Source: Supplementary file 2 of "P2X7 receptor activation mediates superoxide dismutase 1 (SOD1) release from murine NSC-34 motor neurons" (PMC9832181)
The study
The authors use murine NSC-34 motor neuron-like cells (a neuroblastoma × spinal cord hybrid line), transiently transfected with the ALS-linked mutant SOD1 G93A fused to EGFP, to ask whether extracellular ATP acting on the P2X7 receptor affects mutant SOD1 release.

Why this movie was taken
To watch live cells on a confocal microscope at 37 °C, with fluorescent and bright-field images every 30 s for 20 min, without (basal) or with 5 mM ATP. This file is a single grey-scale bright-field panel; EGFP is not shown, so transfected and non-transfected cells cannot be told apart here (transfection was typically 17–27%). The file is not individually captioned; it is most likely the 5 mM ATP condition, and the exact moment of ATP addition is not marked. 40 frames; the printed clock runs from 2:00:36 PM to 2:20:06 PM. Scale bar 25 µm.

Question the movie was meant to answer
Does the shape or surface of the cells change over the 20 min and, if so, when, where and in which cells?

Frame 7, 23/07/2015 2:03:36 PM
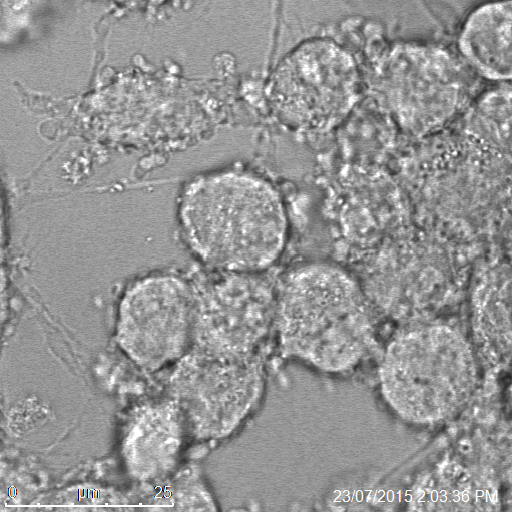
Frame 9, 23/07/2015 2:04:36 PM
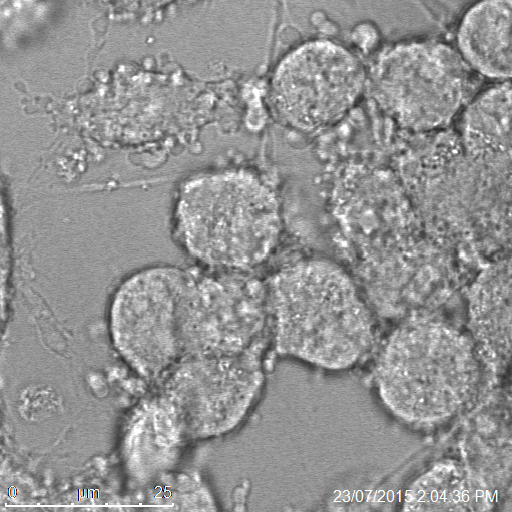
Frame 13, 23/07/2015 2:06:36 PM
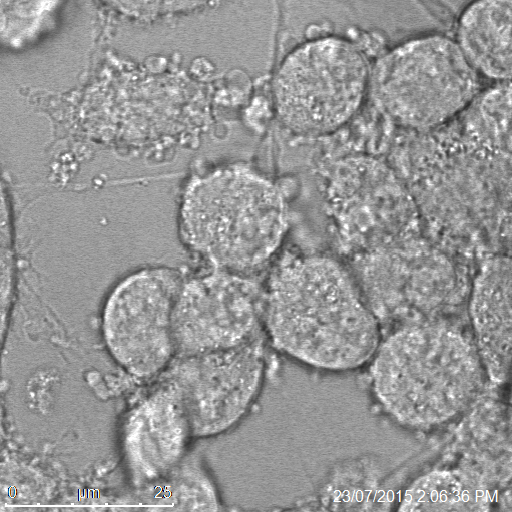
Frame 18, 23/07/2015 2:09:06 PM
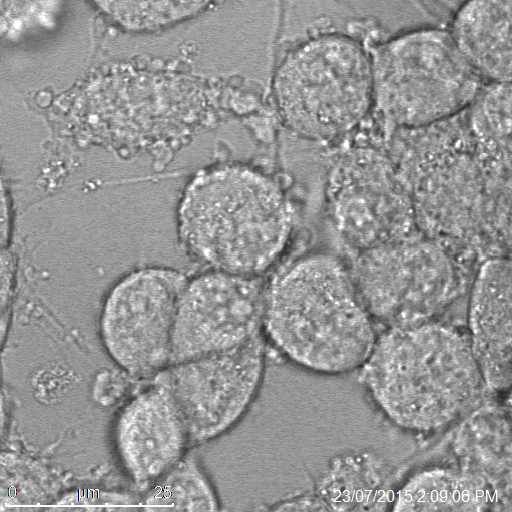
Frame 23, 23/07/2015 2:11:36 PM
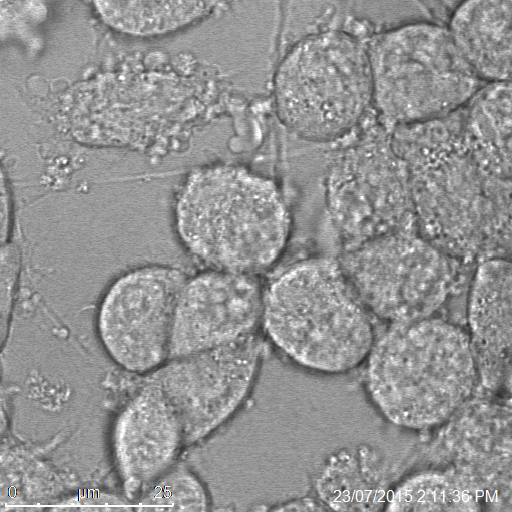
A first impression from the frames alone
A persistent hot spot makes dumbbells, spheres, fingers and tubes at the same junction. Successive large clear bodies arise here: a dumbbell near frame 9, a sphere near frames 14-16, lobes and a finger near frames 21-28, and a tube near frames 38-40. The notes explain each separately, but their shared position is unexplained. A retained neurite contact could leave a membrane reservoir with little cortex, acting as a pressure relief valve for the spindle cell. If so, large vesicle-like bodies would be made mainly at retracting processes rather than on cell bodies.

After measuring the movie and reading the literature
Large blebs recur where two cells meet
In one recording of ATP-treated motor-neuron-like cells, unusually large membrane blebs kept appearing in the gap beside one flat cell's shrinking process, but some belong to the neighbouring cell and only two large bodies, a finger and a tube, are clearly rooted on the flat cell.

What could not be tested comes first. The recording is one field and the map is one cell. No other ATP field or no-ATP control is supplied: the other two files are the EGFP and overlay channels of the same field. Nothing here measures cortex, membrane supply or pressure. So position can be described, and cause cannot.

The spindle cell blebs over its whole edge after ATP. At its right end large clear bodies follow one another: a dumbbell at frame 9, a dome at 12, a sphere at 15, lobes at 21-23, a finger at 25-28 and a tube at 36-40. Repeated frames and whole-frame drift are excluded.

They do not share one origin. When the gap opens at frames 28-30, bright material stays on the topmost cell where the dumbbell and other bright masses had been. I infer that these belong to the neighbour or the upright neurite. Only the finger and the tube are plainly rooted on the spindle cell.

I mapped bodies of 2 µm or more in twelve frames, leaving out ten seated on the neighbour. Per unit edge the right process has 1.8 times the rest (26 v 48 entries), 3.9 times at 3 µm (16 v 14) and 4.8 times at 4 µm (7 v 5). Against this: the annotation was unblinded; four of the seven largest have an uncertain owner, and without them the last ratio is about 2.0, resting on two events; the automatic detector failed; box activity was equivocal and higher along the top in later frames.

The first reader's explanation is weakened in two ways. The cells look separate at frames 29-30, yet the tube forms later; but that is one event, it reaches the neurite again, and an invisible tether is possible. And the left process end of the same cell is not enriched, so 'mainly at retracting processes' fails in the one cell counted. Mixed sources plus a locally weak, shortening process is my preferred reading, at about even odds.

The source paper reports 1-3 µm blebs in transfected and untransfected cells, and Fig. 5C marks a bleb on this very cell. The passages read do not mention position, recurrence or larger bodies. Local control of bleb sites is established, and neurite retraction with blebbing is known in neuronal lines. My searches returned no report of this site pattern under ATP. What remains new is a small positional detail on one cell.

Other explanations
1) Projection of several sources with no true spindle hot spot.
FOR: bright masses stay on the topmost cell after the gap opens; 10 bodies assigned there; 4 of 7 large R entries have uncertain owner.
AGAINST: finger and tube are rooted on the spindle cell.
25%.

2) Visibility/annotation bias.
FOR: unblinded; clear background in the gap; top edge partly hidden from about f27; ≥2 µm ratio falls to 1.3 with a longer edge; activity boxes equivocal.
AGAINST: bodies of 4 µm or more should be hard to miss on the clear left and lower sides.
15%.

3) Retained neurite contact as membrane reservoir/relief valve (first reader).
FOR: most large entries (5 of 7 ≥4 µm) come in f6-27 while the gap is bridged; the late tube again reaches the neurite and topmost cell.
AGAINST: the two cells look separate at f29-30 and the tube starts afterwards. This is one event, and a tether too thin to see is not excluded.
7%.

4) Floating debris or shed vesicles.
FOR: the f30 and f33 rings may be detached.
AGAINST: finger and tube are continuous with the cell.
3%.

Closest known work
Nearest opened: PMC9832181 (source): same cell, same blebbing, already in print. What is left as new is only the position and size pattern on one cell.
- PMC3989058 (review, passages opened): local loss of membrane-cortex attachment or cortex rupture sets bleb sites; membrane reservoirs assumed. Same general mechanism; not P2X7 or neurites.
- PMC5532237 (passages opened): geometry predicts bleb sites in Dictyostelium. Same idea, different cell and stimulus.
- PMC10778383 (passages opened): low peripheral vimentin predicts blebbing in HT1080; no process-tip site.
- PMC10329692 (passages opened): neurite retraction with blebbing in stressed neuronal lines; ethanol, no site-size link in what I read.
- PMC6247771 (passages opened): P2X7 bleb time-lapse, HEK-P2X7 positive control, none in human microglia; no site map in what I read.
- PMC5641356 (passages opened): NSC-34 cells and S1P retraction; no bleb passage returned.
- PMC4522647 (not opened, abstract): one large leader bleb in confined cancer cells.

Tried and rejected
- Automatic ring finding with texture segmentation failed: it marked blank background and missed the obvious f15 sphere. Not used.
- Box activity: equivocal, reversed late; counted against.
- Other cells: a lasting cluster of clear bodies lies near the lower-left cells (visible about f10-30), but its owner is hidden by crowding; the remaining cells were not mapped. 0 counted repeats.
- 'Retained contact required': weakened, not excluded (one late tube; invisible tether possible).
- 'Made mainly at retracting processes': came out against, since the left process end is not enriched.
- Other files as replicates: rejected, same field.

